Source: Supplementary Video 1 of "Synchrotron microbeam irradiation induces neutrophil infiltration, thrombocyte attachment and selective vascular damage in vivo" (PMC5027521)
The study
The authors cut off the ventral half of the tail fin of adult zebrafish, let it regrow for 5-7 days, then irradiate the fin with a single narrow synchrotron X-ray beam (25-800 µm wide, 5000 Gy). They compare the young, regrowing vessels and tissue with the mature, uncut half.

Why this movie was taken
It is live stereomicroscopy of an anaesthetised Tg(fli1a:eGFP)y1 fish, shown in greyscale. GFP marks endothelial cells and a subpopulation of blood cells. From the text it is most likely the regrowing (immature) fin about 6 h after a 50 µm beam; the file's short caption does not confirm the beam width, time or region. The beam path is not marked in the frames. Single panel; the printed clock runs from 0 to about 13.7 s. The printed scale bar reads 750 µm, which seems large for this magnification and may be wrong.

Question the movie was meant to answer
How do GFP-positive blood cells behave in the vessels at the irradiated site over several seconds?

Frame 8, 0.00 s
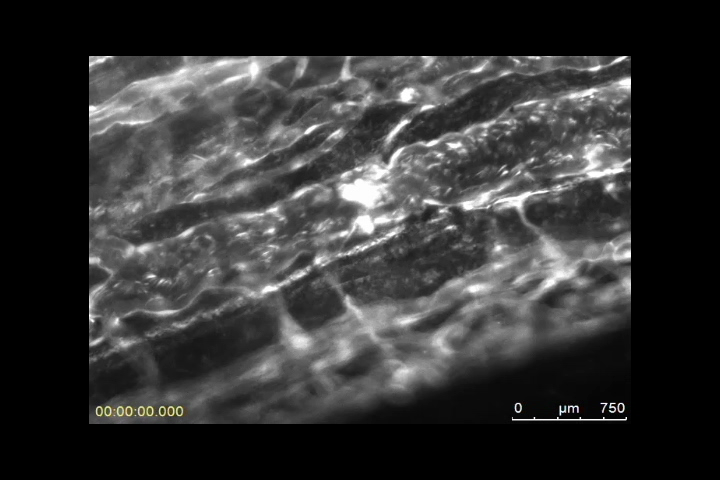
The regrowing tail fin feeds its new tissue through a vascular plexus that is still being remodelled. In a mature zebrafish caudal fin, each bony ray contains an artery and is flanked by two veins (PMC12924073), with finer vessels linking them. Young vessels are typically wider and less regular, with weaker junctions and less mural support, so a microbeam may injure them more readily than mature ones. The question is whether blood cells keep flowing past the injured endothelium or stick to it. The GFP-positive ones are probably largely thrombocytes, which are labelled in a fli1-driven GFP line (PMC3388482).

Here the fli1a:eGFP endothelium outlines broad, irregular channels running roughly parallel, with thin branches linking one long vessel to a hazier network near the fin margin, consistent with an immature plexus. Bright specks and short streaks crowd the large lumen too densely for a labelled subpopulation, and similar grain covers tissue that should lack GFP. Most are therefore probably unlabelled red cells glinting in stray light rather than GFP-positive cells. A large, very bright mass with a smaller one beside it sits mid-field, possibly blood cells clumped at the irradiated site, though bunched endothelium could look similar. One frame cannot separate adherent from flowing cells; the next seconds should.

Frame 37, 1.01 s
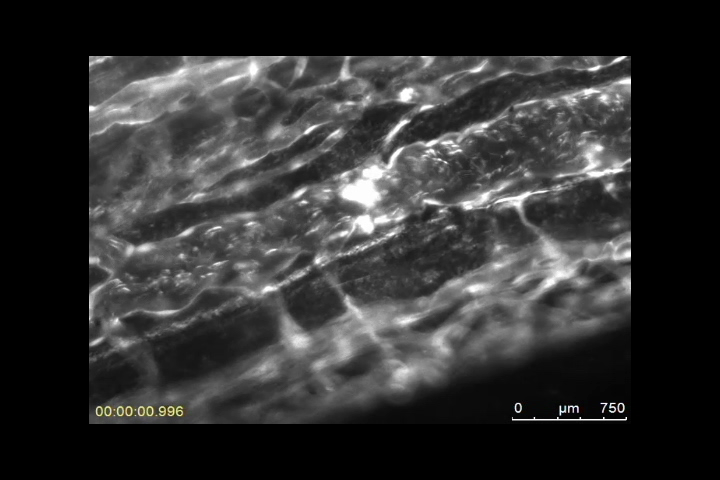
Blood is streaming through the large vessel in one direction, along the channel from the narrower stretch toward the wider one, past the presumed irradiated site. The dense specks, probably mostly red cells, advance together by one to two cell lengths between successive pictures on both sides of the bright mass, while the endothelial walls and linking branches hold still. The young vessel has therefore not shut down. Cells move fastest as they reach the mass and slow by nearly half where the lumen widens beyond it, as expected when one stream passes a narrowing. Their pace varies little over the second, with no obvious pulse; this would suit a vein, although a small artery far from the heart can also be damped. In a narrower neighbouring vessel on the side away from the fin margin, one stretch appears to run the opposite way; that reading is tentative.

The bright core keeps its place and overall shape against this traffic, as expected of adherent cells, perhaps thrombocytes or leukocytes on injured endothelium, though bunched endothelium fits too. It is so bright that cells crossing in front of or behind it would be hidden. It probably narrows the lumen rather than plugging it, but collateral vessels could share the flow. The grain in the dark bands flanking the vessel does not move, so it belongs to tissue between vessels rather than to flowing red cells.

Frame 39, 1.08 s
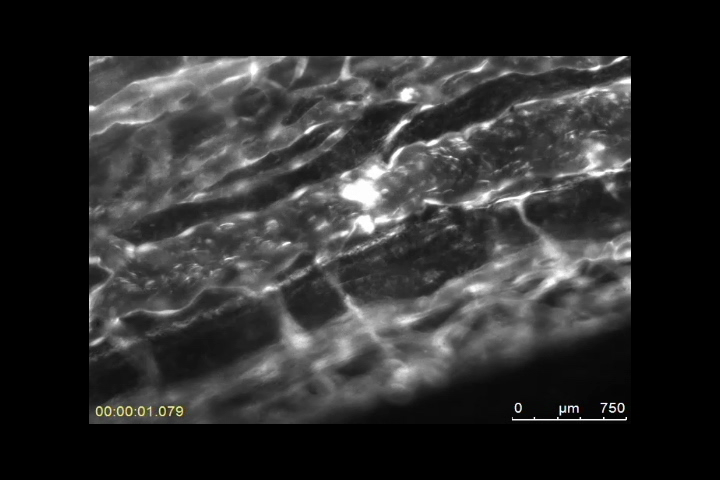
Blood in the large vessel keeps streaming as a body of cells, toward the bright mass on one side and away from it on the other. Over about 80 ms the specks upstream shift together along the vessel by roughly one and a half times the distance covered in the wider lumen beyond, continuing the pattern of the past second. They are so numerous that most are probably unlabelled red cells seen by scattered light, not GFP-positive cells. The printed bar would give about 1 mm/s upstream, probably too high because it would also make single blood cells several times too large.

The brighter swellings along the vessel wall stay put, so they are probably endothelial cell bodies bulging at their nuclei rather than adherent blood cells. The core of the mass is also unchanged. Coherent flow on both sides argues against a complete plug, although side branches could still carry part of it. The grainy tissue outside the vessel does not move and only dims slightly, together with the specks, so it gives no sign of flow there.

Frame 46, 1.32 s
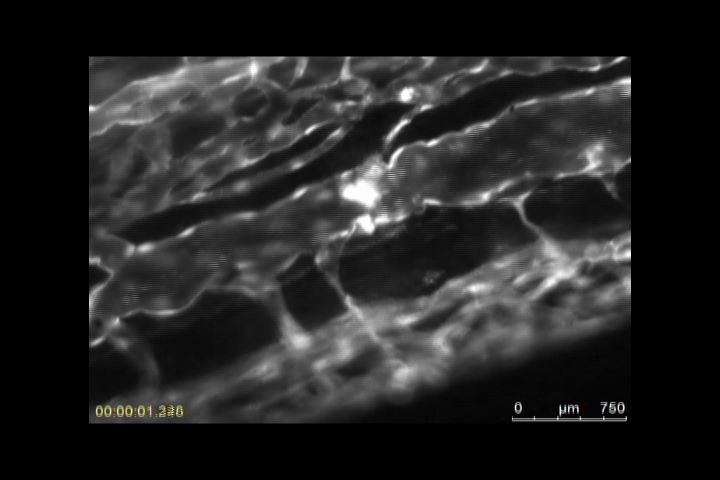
The vessel is not emptying: the red cells probably become invisible because the stray light that revealed them fades. The specks in the lumen and the grain in the GFP-free tissue dim together, while the GFP-bearing walls, marginal plexus and bright mass stay bright. What goes is therefore a scattered-light layer, leaving mainly fli1a:eGFP. The fading specks are still carried along the vessel, in the same direction and at about the same pace as before on both sides of the mass, so flow continues through the change.

The lumen keeps a haze with soft patches, perhaps endothelium above and below focus, and only a few sharp cells remain. These are the GFP-positive minority, two of them just beyond the mass. Most of the blood from here on cannot be seen. The bright mass persists, consistent with adherent cells or bunched endothelium. Beside it, the linking branch now shows clearly where it joins the large vessel, a possible route around any narrowing.

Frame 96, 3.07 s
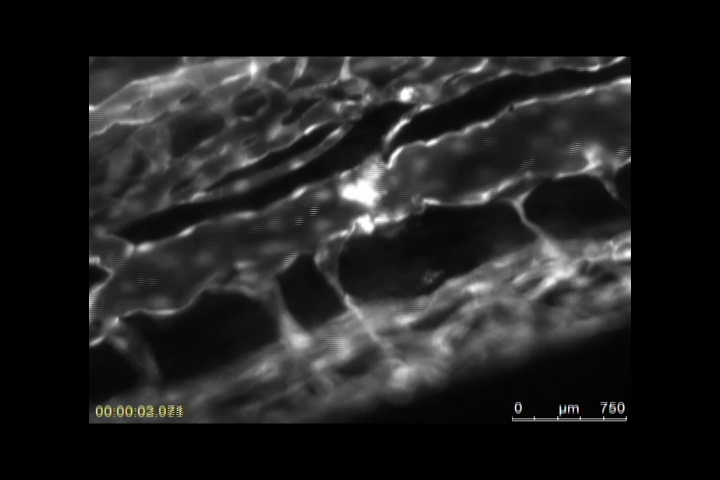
GFP-positive cells are now carried singly through the large vessel, in the same direction as the red cells before them. Sparse round cells approach the mass at a steady pace; one nears the gap between the mass and the marginal wall by about 2.2 s and is then lost in the glare, and another follows a similar course at the end. Other labelled cells travel away beyond the mass, so the vessel is probably narrowed but open. If such a cell is about 8 µm across, its speed is nearer 0.1-0.2 mm/s than the 1 mm/s implied by the printed bar. The doubled, striped image of the last cell is one cell caught at two positions by video interlacing.

Not every cell travels at that speed. Beyond the mass, one cell hugs the wall on the side away from the fin margin and advances at only about a third of the usual pace from about 1.4 s onward. Slow flow near the wall or a cell rolling on endothelium would both explain it.

A small bright body, about one cell across, juts from the downstream edge of the core and stays there throughout, as a cell held on the mass would. The core itself keeps its place; its paler fringe varies, perhaps as cells pass or shift. The soft patches in the lumen hold still, so most are probably out-of-focus endothelial cells in the vessel wall.

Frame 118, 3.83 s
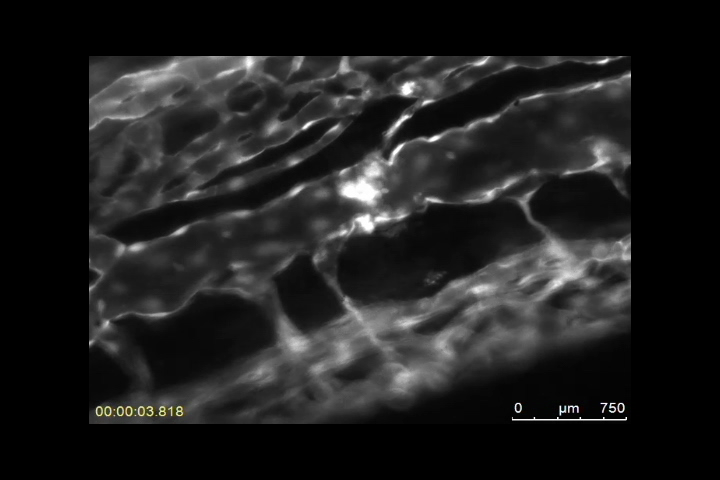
The large vessel is still conducting blood past the bright mass, strengthening the reading that it is narrowed but open. A round GFP-positive cell reaches the upstream edge of the core at about 3.24 s and a matching cell appears at the downstream edge at 3.40 s, then continues down the lumen. If it is one cell, it crossed the core's position in under 0.2 s without delay, at roughly one and a half to two times its earlier pace. It therefore probably passed in front of or behind the core, hidden by the glare: the core does not fill the vessel's whole depth, and flow speeds up where the lumen is tighter.

Farther beyond the mass, the slow cell near the vessel wall keeps moving the same way at about a third of the emerged cell's speed. Slower flow near the wall explains this, as would rolling on endothelium, but it never stops. Another cell is now approaching from upstream.

The small bright body at the core's downstream edge stays put while these cells go by, so it is probably held there. No new adhesion is visible. From about 3.5 s the whole field spreads evenly outward from its centre, including vessels, tissue and fin margin; this is a change in magnification, not vessel dilation.

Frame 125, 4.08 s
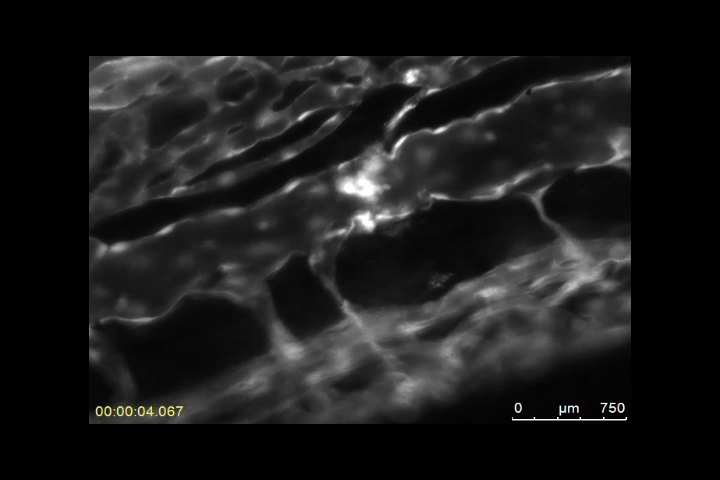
Blood keeps passing along the large vessel on both sides of the bright mass, in the same direction as before. Upstream, the approaching round GFP-positive cell advances at a roughly steady pace without pausing. Beyond the mass, a cell, probably the one that emerged earlier, continues away at broadly similar speed. A fainter cell may be following near the wall farther upstream. Steady flow on both sides fits a narrowed but patent channel, although side branches could still carry part of the flow.

The mass keeps its shape, the small body on its downstream edge included, and shows no visible capture or release of cells over this quarter second, too short to exclude slow recruitment of thrombocytes or leukocytes.

The vessel is not dilating: its walls, the linking branches and the surrounding tissue all enlarge together by about 8% as the magnification change continues. This may also explain the slight dimming, and since the printed bar stays the same, speeds remain relative.

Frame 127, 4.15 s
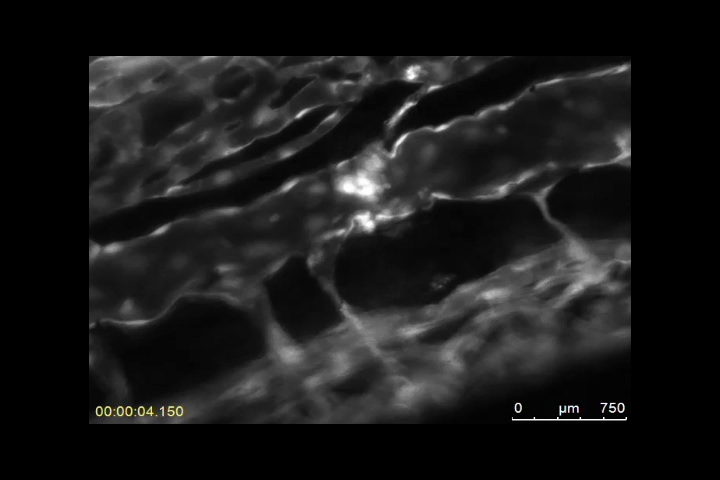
Flow through the large vessel continues at about the same pace on both sides of the bright mass. Over these 83 ms, the round GFP-positive cell upstream takes another short step toward the mass, and the cell beyond it moves on by a similar distance. Neither pauses. A tight plug should slow or stop cells next to it, so similar speeds fit a partly open channel, although two cells cannot show how much blood the side branches carry. The soft patches along the lumen stay nearly still relative to the walls, as expected of out-of-focus endothelium.

The mass neither gains nor loses a visible cell. Its core looks lobed, with rounded parts perhaps the size of blood cells, which leans slightly toward a cell clump, but bunched endothelium remains possible.

The marginal plexus shifts most but does not remodel: its strands and the linking branch move outward together, part of the continuing magnification change, so any flow inside it remains unreadable.

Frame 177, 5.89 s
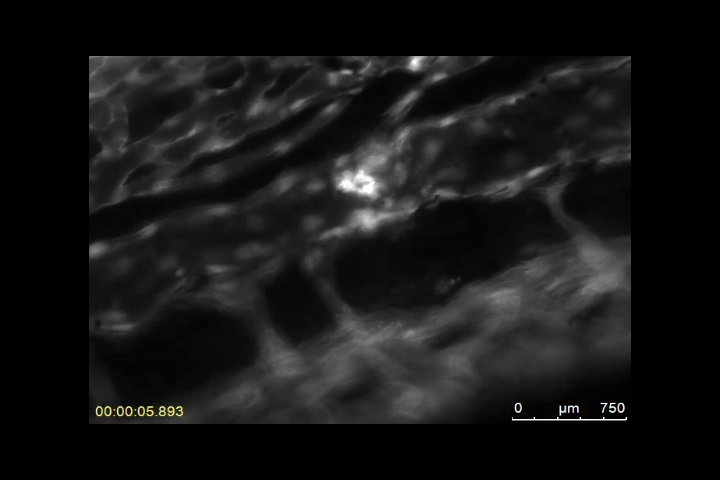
The obstruction now appears to catch a cell for a moment on its upstream face. The round GFP-positive cell approaches steadily until about 4.5 s, then drops to roughly a quarter of its speed as it meets the core. It slides along the upstream face toward the marginal side for about half a second before its image merges with the core at about 5.1 s. A brief tether to the mass would explain this, but so would slow flow where a stream meets a blunt obstacle. Its fate is hidden. Cells still travel beyond the mass meanwhile, so the vessel as a whole stays open.

Two other small bodies hold still: the one on the core's downstream edge, until blur hides it after about 5.2 s, and a round one beside the smaller neighbour from about 4.8 s. Both look like held cells, though their identity is open.

The enlargement ends by about 4.7 s, near 20% overall. From about 5.2 s focus shifts instead: side walls, linking branches and marginal plexus blur together while the patches inside the lumen become more distinct. That fits endothelial cells in the vessel's near or far wall, not new adhesion, and the branches' apparent thickening is defocus rather than dilation. The core resolves into rounded lobes around a darker centre, leaning further toward packed blood cells, though bunched endothelium remains possible. Its pale fringe softens, so it probably lies at another depth.

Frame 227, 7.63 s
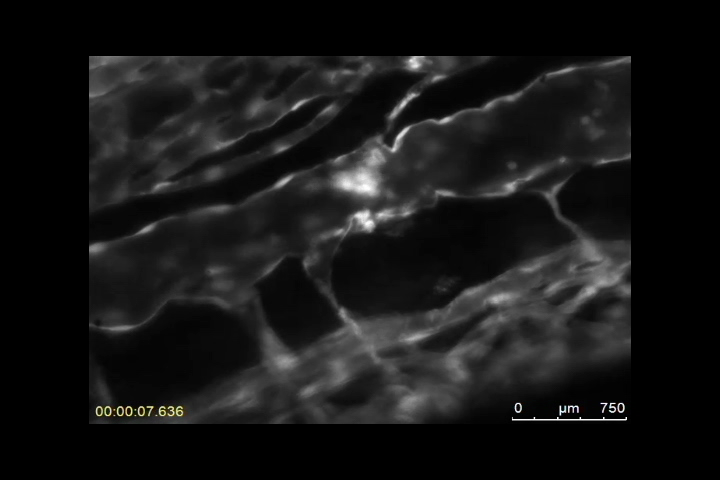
Blood is still passing through the narrowed stretch, and one GFP-positive cell can now be followed all the way through. It advances steadily upstream, runs between the bright mass and its smaller neighbour on the marginal wall at about 6.9-7.0 s, and emerges beyond. It covers roughly half as much distance again per step at the narrowing, then slows, as flow through a tighter but open lumen would make it. It never stops.

Before this, the mass appears to lose cells. From about 6.2 s several small cells come into view right against its downstream face, and by 6.5 s they are travelling away loosely together. One starts from the place where a small body had sat on the core's edge, and that body is gone when focus returns. This fits a loose cluster being shed, but blur hid the edge just beforehand, so cells emerging from behind the mass are also possible. The group later moves somewhat slower than the single cell.

Focus returns to mid-vessel by about 6.5 s, sharpening walls and branches while the lumen patches fade, which supports their lying in the near or far wall. The main core blurs as the smaller neighbour sharpens into lobes where a linking branch joins, so the two sit at different depths. Neither visibly gains cells.

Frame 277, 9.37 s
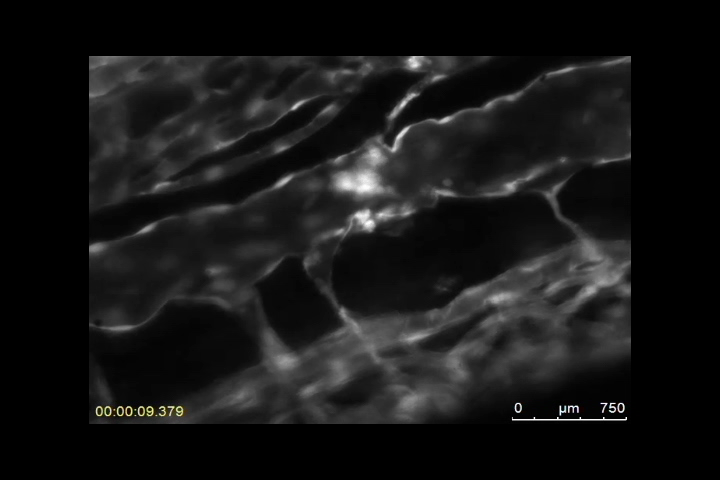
Blood continues to flow past the bright mass, and most GFP-positive cells beyond it are carried away without sticking. The single cell seen there earlier slows gently along the widening lumen and leaves the field at about 8.8 s, after the loose group ahead of it. Another round one appears near the marginal wall at the end, its route through the narrowing unseen. Gaps between sharp cells probably reflect how sparse these labelled cells are rather than stalled flow, since faint elongated cells still shift position upstream.

One small cell behaves differently. By about 8 s a rounded body has taken up a place at the downstream, marginal corner of the core, and it stays there to the end of the interval, shifting by less than its own width while the stream passes. It is held for well over a second, either tethered to the mass or sheltered in slow flow behind it. How it arrived is not seen.

The bright core and its smaller neighbour hold still, as firmly attached cells or endothelium would. The pale fringe keeps changing, sometimes ring-like and sometimes compact, while nearby walls stay sharp. That favours loosely held cells stirred by flow, or cells passing behind them, over fixed endothelium at the fringe.

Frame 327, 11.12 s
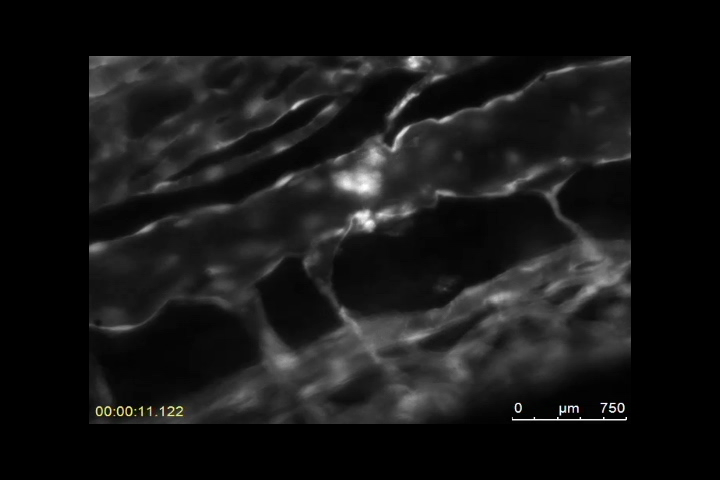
The obstruction releases cells into the stream: two small GFP-positive cells leave its downstream edge in turn. The round cell that had been sitting at the core's marginal corner shifts outward, comes free at about 9.9 s and travels down the lumen. A second becomes distinct beside the core from about 10 s, lingers for some 0.6 s, and is carried off at about 10.75 s, quickly reaching the speed of the surrounding flow. Both cells were held and then let go, by weak adhesion breaking or by escape from the sheltered flow behind the core. The core and smaller neighbour do not visibly shrink.

Other cells pass without lingering. An elongated cell streams from the pale fringe at about 9.6-9.7 s and outpaces the first released cell, perhaps because it lies in quicker flow; whether it was attached is not shown. The round cell noted earlier near the marginal wall runs along it with a neighbour, without stopping, until both are lost against the bright wall near the side branch at about 10.2 s. A faint cell then appears farther along that wall, creeping at about a quarter of their pace; it may be one of them slowed on the endothelium, but the identity is uncertain.

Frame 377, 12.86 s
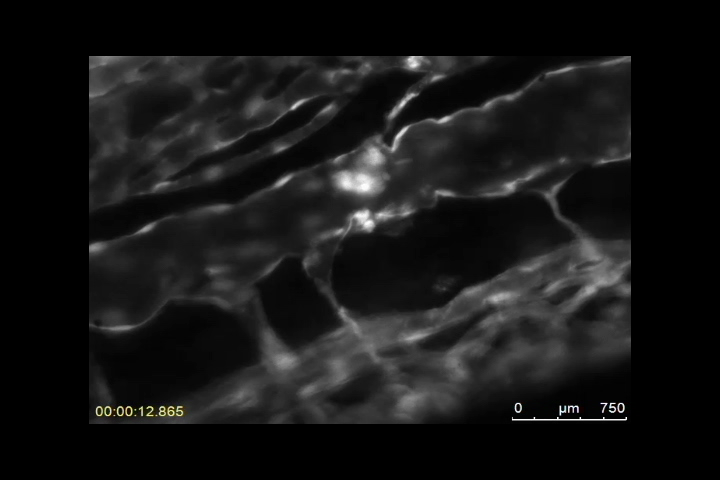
Blood beyond the bright mass is moving as layered flow, carrying the two released cells at different speeds. The second to leave, sharp and round, travels down the lumen, slowing only gently, and draws level with the first, fainter and blurrier, which began well ahead but covers only a little over half the distance per step. The fainter cell probably lies deeper or shallower, closer to the near or far wall. A third cell, near the marginal wall past the side branch, creeps along about four times more slowly. Slow flow near the wall explains this, though a thrombocyte or leukocyte rolling on endothelium could look similar; it does not clearly stop.

Such differences suggest cells that leave the mass then travel independently rather than as one shed clump. Another cell follows by the end, so sparse labelling again explains the emptier lumen.

At the mass, the core and smaller neighbour hold firm. The pale fringe turns ring-like, tapered, then more rounded, with an elongated cell streaming off just downstream at about 12.2 s. By about 12.3 s another small round cell stands out at the downstream edge of the core, where the second released cell had been, and it stays there to the end. The edge thus appears to hold a new cell after losing others, although its arrival is not seen.

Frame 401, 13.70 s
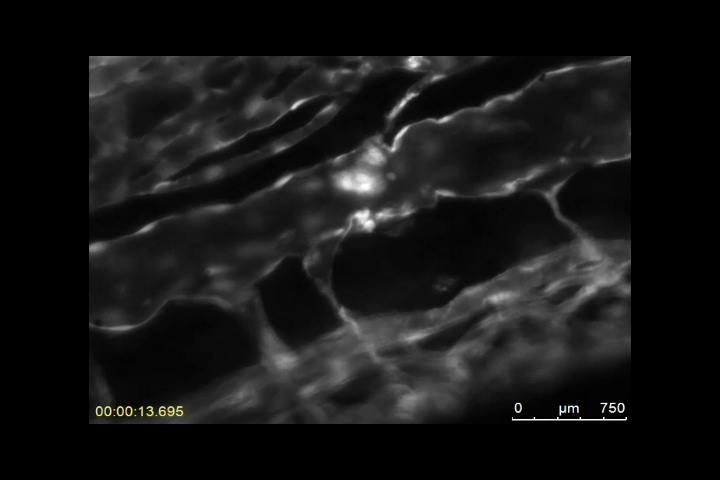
A small round GFP-positive cell is still held, at least briefly, at the downstream edge of the bright mass while blood flows past it. It stays beside the core for the full 0.8 s, about 1.4 s in all since it became distinct, drifting downstream by less than its own width. Nearby streaks move away along the lumen, and a pair of elongated cells appears far beyond. Earlier cells lingered at this edge and were then carried off, so this is probably another turn of the same hold-and-release behaviour. A loose tether to the mass or injured endothelium would explain it, but so would slow or recirculating flow in the core's shelter. Neither its arrival nor its release is seen.

The pale fringe ends more compact, and the core and smaller neighbour stay fixed. Together the seconds recorded support a narrowed but open vessel with a stable, probably cellular obstruction and a loose edge. Whether thrombocytes, leukocytes or partly bunched endothelium form it cannot be settled with this marker alone, and its origin in the beam remains an inference.

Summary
The regrowing fin carries blood through a wide young vessel, joined by fine branches to a plexus at the fin margin. A bright GFP-positive mass and a smaller neighbour sit in or against this vessel throughout. For the first second, dense specks, probably red cells seen by stray light, stream past the mass in one direction, fastest at the narrowing and about half as fast in the wider lumen beyond. By 1.3 s that light has faded, leaving the sparse GFP-positive cells. Most of these keep moving: one crosses the core's position between 3.2 and 3.4 s, and another runs between the mass and its neighbour near 6.9 s, faster in the gap. Some do not. A small body sits on the core's downstream edge from 1.3 s until blur hides it after about 5.2 s; one cell slows about fourfold on the upstream face from 4.5 to 5.1 s; a loose group leaves the downstream face at about 6.2-6.5 s. A cell present there by 8 s is released at 9.9 s, a second at about 10.75 s, and a third stays from 12.3 s to the end. The spreading at 3.5-4.7 s is magnification and the blurring at 5.2-6.5 s is focus, not dilation. The vessel is narrowed but open, with a stable obstruction that probably contains blood cells and has a loose downstream edge.

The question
Largely answered for these seconds. Most GFP-positive blood cells flow past the mass without stopping, but several are held at its edge for about half a second to several seconds, and at least two are seen to be carried off afterwards (9.9 and 10.75 s). One cell nearly stops on the upstream face. This fits transient adhesion, but sheltered or stagnant flow around an obstacle could also hold cells, and no permanent capture is seen. A few cells beyond the mass move near the wall at a third to a quarter of the usual speed, by slow flow or rolling. The labelled cells are probably largely thrombocytes, which a fli1-driven GFP line marks (PMC3388482), but leukocytes and bunched endothelium remain possible in the mass. The movie cannot show when the mass formed or prove that the beam caused it: it has no pre-irradiation view, unirradiated control or second marker. The printed bar would make blood cells several times too large; if they are about 8 µm, flow is roughly 0.1-0.2 mm/s.

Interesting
1. The smaller neighbour, the main mass and a third bright cluster across the adjacent tissue form a rough line crossing the vessels. They could mark the beam track, or simply branch junctions where cells collect. Confidence is low. Registering the beam position, and imaging the same vessels before and after exposure, would test this.

2. Cells repeatedly linger at the core's downstream edge and then leave. That they linger and leave is well supported; that they adhere is not, because the wake of an obstacle can trap cells too. Faster, longer imaging with cd41:GFP thrombocytes or mpx-labelled neutrophils, in a line with endothelium in another colour, plus passive tracer beads, would separate these. If shed cells are activated thrombocytes, small emboli should appear downstream.

3. A small, faint GFP-positive patch stays in the dark tissue between the large vessel and the marginal plexus. It could be a cell that left a vessel, an endothelial fragment or sprout tip, or autofluorescence. Its presence is fairly certain; its identity is not. Confocal stacks, a spectral check, fluorescent dextran for leakage and later imaging for sprouting would help.

